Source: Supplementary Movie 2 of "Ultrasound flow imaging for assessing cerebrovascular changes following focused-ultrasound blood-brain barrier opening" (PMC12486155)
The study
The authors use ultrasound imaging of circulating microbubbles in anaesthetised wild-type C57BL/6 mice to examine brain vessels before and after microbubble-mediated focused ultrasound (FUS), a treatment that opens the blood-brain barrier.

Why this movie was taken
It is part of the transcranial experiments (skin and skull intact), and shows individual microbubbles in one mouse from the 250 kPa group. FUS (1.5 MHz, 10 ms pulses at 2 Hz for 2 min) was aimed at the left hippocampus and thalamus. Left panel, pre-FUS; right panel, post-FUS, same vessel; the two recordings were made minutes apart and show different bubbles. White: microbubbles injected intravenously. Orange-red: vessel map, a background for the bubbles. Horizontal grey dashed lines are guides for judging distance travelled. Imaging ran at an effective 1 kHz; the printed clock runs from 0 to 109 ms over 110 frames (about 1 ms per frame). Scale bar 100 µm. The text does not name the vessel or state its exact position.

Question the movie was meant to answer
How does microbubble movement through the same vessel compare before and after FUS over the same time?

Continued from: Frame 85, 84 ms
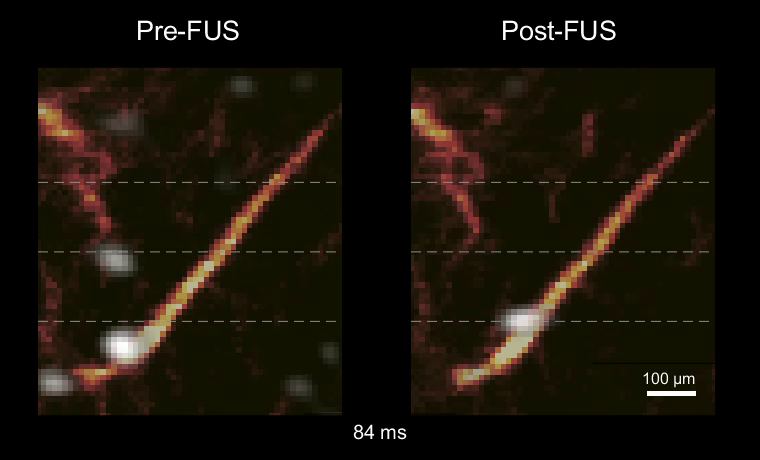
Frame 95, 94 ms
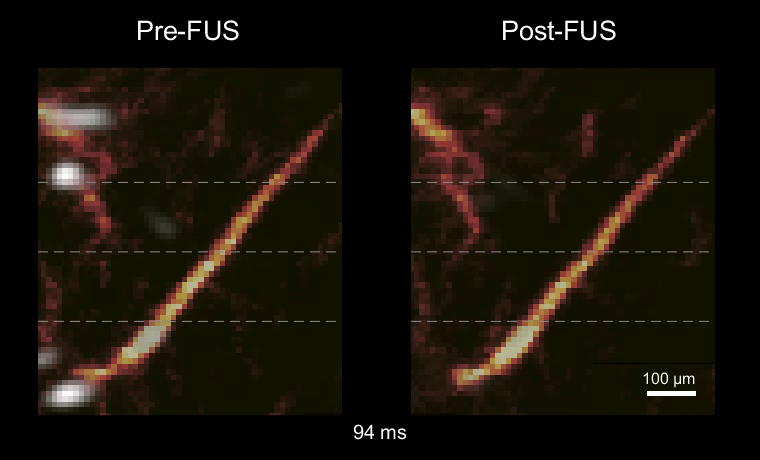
Blood in the long vessel carries no clearly trackable bubble in either recording by 94 ms, so the comparison ends this interval undecided. Before FUS, the echo above the hook stays bright through 87 ms, lengthening with only about 5 µm of net advance, then is almost gone by 89 ms and does not return. It probably leaves the slice or is cancelled by overlap; bursting cannot be excluded.

After FUS, the bubble creeps under 10 µm while fluctuating, then is effectively lost by 89 ms. A faint hook signal present from about 86 ms coexists with it, so is probably another bubble, and fades out by 94 ms after perhaps 20 µm of outward drift. Neither loss supports constriction.

Before FUS, the echo beyond the hook now shifts about 40 µm in 7 ms, partly back toward the vessel, so its earlier outward drift is weaker evidence of flow there; it may be a succession of bubbles. New bright echoes around the shorter vessel show that bubbles remain in that region. Another bubble brightens far from the long vessel, where no vessel is clearly mapped, is very bright at 89 ms and is gone by 94 ms, probably passing through a sparsely visited small vessel.

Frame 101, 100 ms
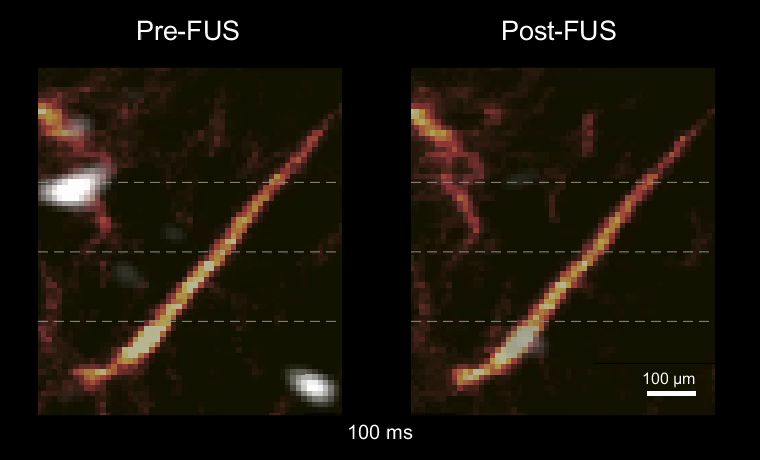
Blood in the long vessel still carries no trackable bubble in either recording, so FUS-induced slowing remains untested here. After FUS, a faint bubble echo becomes detectable at 100 ms on the flank of the lower stretch; before FUS, a similar one appears in nearly the same place at 98 ms and is lost by 99 ms. That spot may be where a small side branch or this vessel crosses the imaged slice, but neither sighting gives a speed.

Before FUS, the echo beyond the hook fades nearly in place over about 5 ms, and the neighbouring left-edge echo brightens, then disappears. Gradual fading favours bubbles leaving the slice over bursting. Beside the shorter vessel, the bubble is lost by 96 ms; a much brighter echo about 30 µm away by 100 ms is probably another bubble or several overlapping. A faint bubble between the two vessels drifts about 25 to 30 µm in 6 ms, near 4 to 5 mm/s, suggesting slow flow in an unmapped small vessel. A bubble brightens again far from the long vessel from about 99 ms, within roughly 30 µm of a place visited at 88 to 92 ms, so a small vessel that the map misses probably runs there.

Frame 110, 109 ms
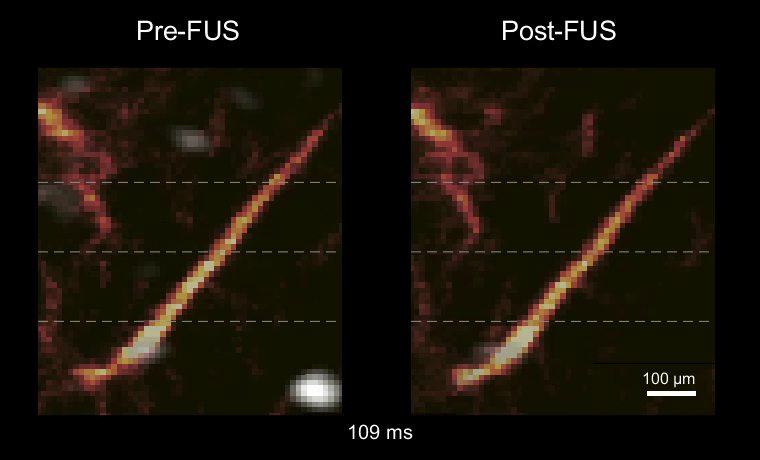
Blood in the long vessel's lower stretch carries detectable bubbles again in both recordings, at the flank site noted at 100 ms, which supports a branch or a vessel crossing the slice there. After FUS, the echo peaks between 103 and 105 ms, stays nearly in place through 106 ms, and by 109 ms is faint on the vessel's opposite flank. That late 50 to 60 µm shift in 3 ms is probably partly a handover between bubbles. Before FUS, an echo brightens there by 106 ms, then draws about 25 µm toward the vessel's line while fading. Neither gives a dependable speed.

Before FUS, the cluster beside the shorter vessel separates into two echoes and fades, while the bubble far from the long vessel stays bright with under 15 µm net drift, suggesting slow capillary flow or movement across the slice.

As the movie ends, bubbles have advanced hookward in both recordings, so the vessel stayed perfused after FUS. Across their long tracks the post-FUS bubble averaged a little over 4 mm/s against 6 to 7 mm/s before, roughly a third slower. The slower transit in this pair is measured; constriction as its cause, or FUS as its trigger, is possible but not shown by one bubble each.

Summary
Blood pressure drives plasma, red cells and microbubbles through this brain vessel, while mural cells set its calibre and resistance. Bubbles stay in the lumen, so their travel reports blood transit, although overlapping echoes and movement across the imaged slice make them flicker. After FUS, a bubble is detectable in the vessel's upper third from about 2 ms and moves toward the hook at a fairly steady average pace until lost by 89 ms. Before FUS, an echo appears at 13 ms, fades by 18 ms, and is on the vessel again from 25 ms; it advances hookward through repeated losses to the region just above the hook by 71 ms. Those flashes fall along one nearly straight distance-time track, so a single flickering bubble, or a tight group, is the simplest reading. After the 74 ms loss the echo returns slightly upstream, so a follower may contribute there; it is almost gone by 89 ms. A new bubble enters the upper third briefly at 70 to 73 ms before FUS, and faint echoes reappear low in the vessel in both recordings by 106 ms. The vessel therefore stayed perfused after FUS. The movie shows neither barrier opening nor vessel-wall movement.

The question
Bubbles move the same way in both recordings, but more slowly after FUS, as the authors' caption also states. Fitted over most of the vessel, the pre-FUS bubble averages 6.4 to 6.9 mm/s (13 to 71 ms) and the post-FUS bubble about 4.3 mm/s (2 to 71 ms), roughly a third slower. At 53 ms the pre-FUS bubble is already about 75 to 80 µm ahead, despite appearing 11 ms later. In the paper's companion movie from a 350 kPa mouse, bubbles in another vessel also slow, from about 3.6 to 2.0 mm/s. Vasoconstriction lasting 5 to 15 min after FUS has been reported [reviewed in PMC12680594] and would fit, if it lies upstream or nearby and reduces flow. White-cell masses that perturb or arrest flow after FUS [PMC7778596] would fit too. A different heartbeat phase, a bubble nearer the wall or systemic pressure could also slow one bubble. One bubble per recording and no sham recording cannot establish a FUS effect.

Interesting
1. Fewer bubbles occupy the surroundings after FUS: about 3.6 echoes per frame outside the long vessel before, 1.3 after, and 4.2 against 0.7 in the second half. Small-vessel perfusion may have fallen, though bubble clearance or dose could explain it, and the pre-FUS count itself drops near zero around 35 to 44 ms. Confidence is low; count bubbles over minutes under steady infusion, with sham controls.

2. The pre-FUS echo dims roughly every 7 to 8 ms while its average advance continues, and it often moves little within a flash, then jumps at the next. Interference between a moving bubble's echo and its neighbours or residual tissue signal probably causes this, so speeds over a few milliseconds can mislead and long tracks are safer. I am fairly sure of the flicker, not its cause. Heartbeat may also matter, since the recording probably spans about one cardiac cycle or less; ECG-gated tracking of many bubbles would separate these.

3. Some bubbles lie where no vessel is clearly mapped. Before FUS, bright echoes visit nearly the same place far from the long vessel at 88 to 92 ms and again from 99 ms, the later one drifting under 15 µm. This probably reflects sparsely visited small vessels or out-of-plane flow. Confidence is moderate; longer volumetric imaging or two-photon angiography would distinguish these.

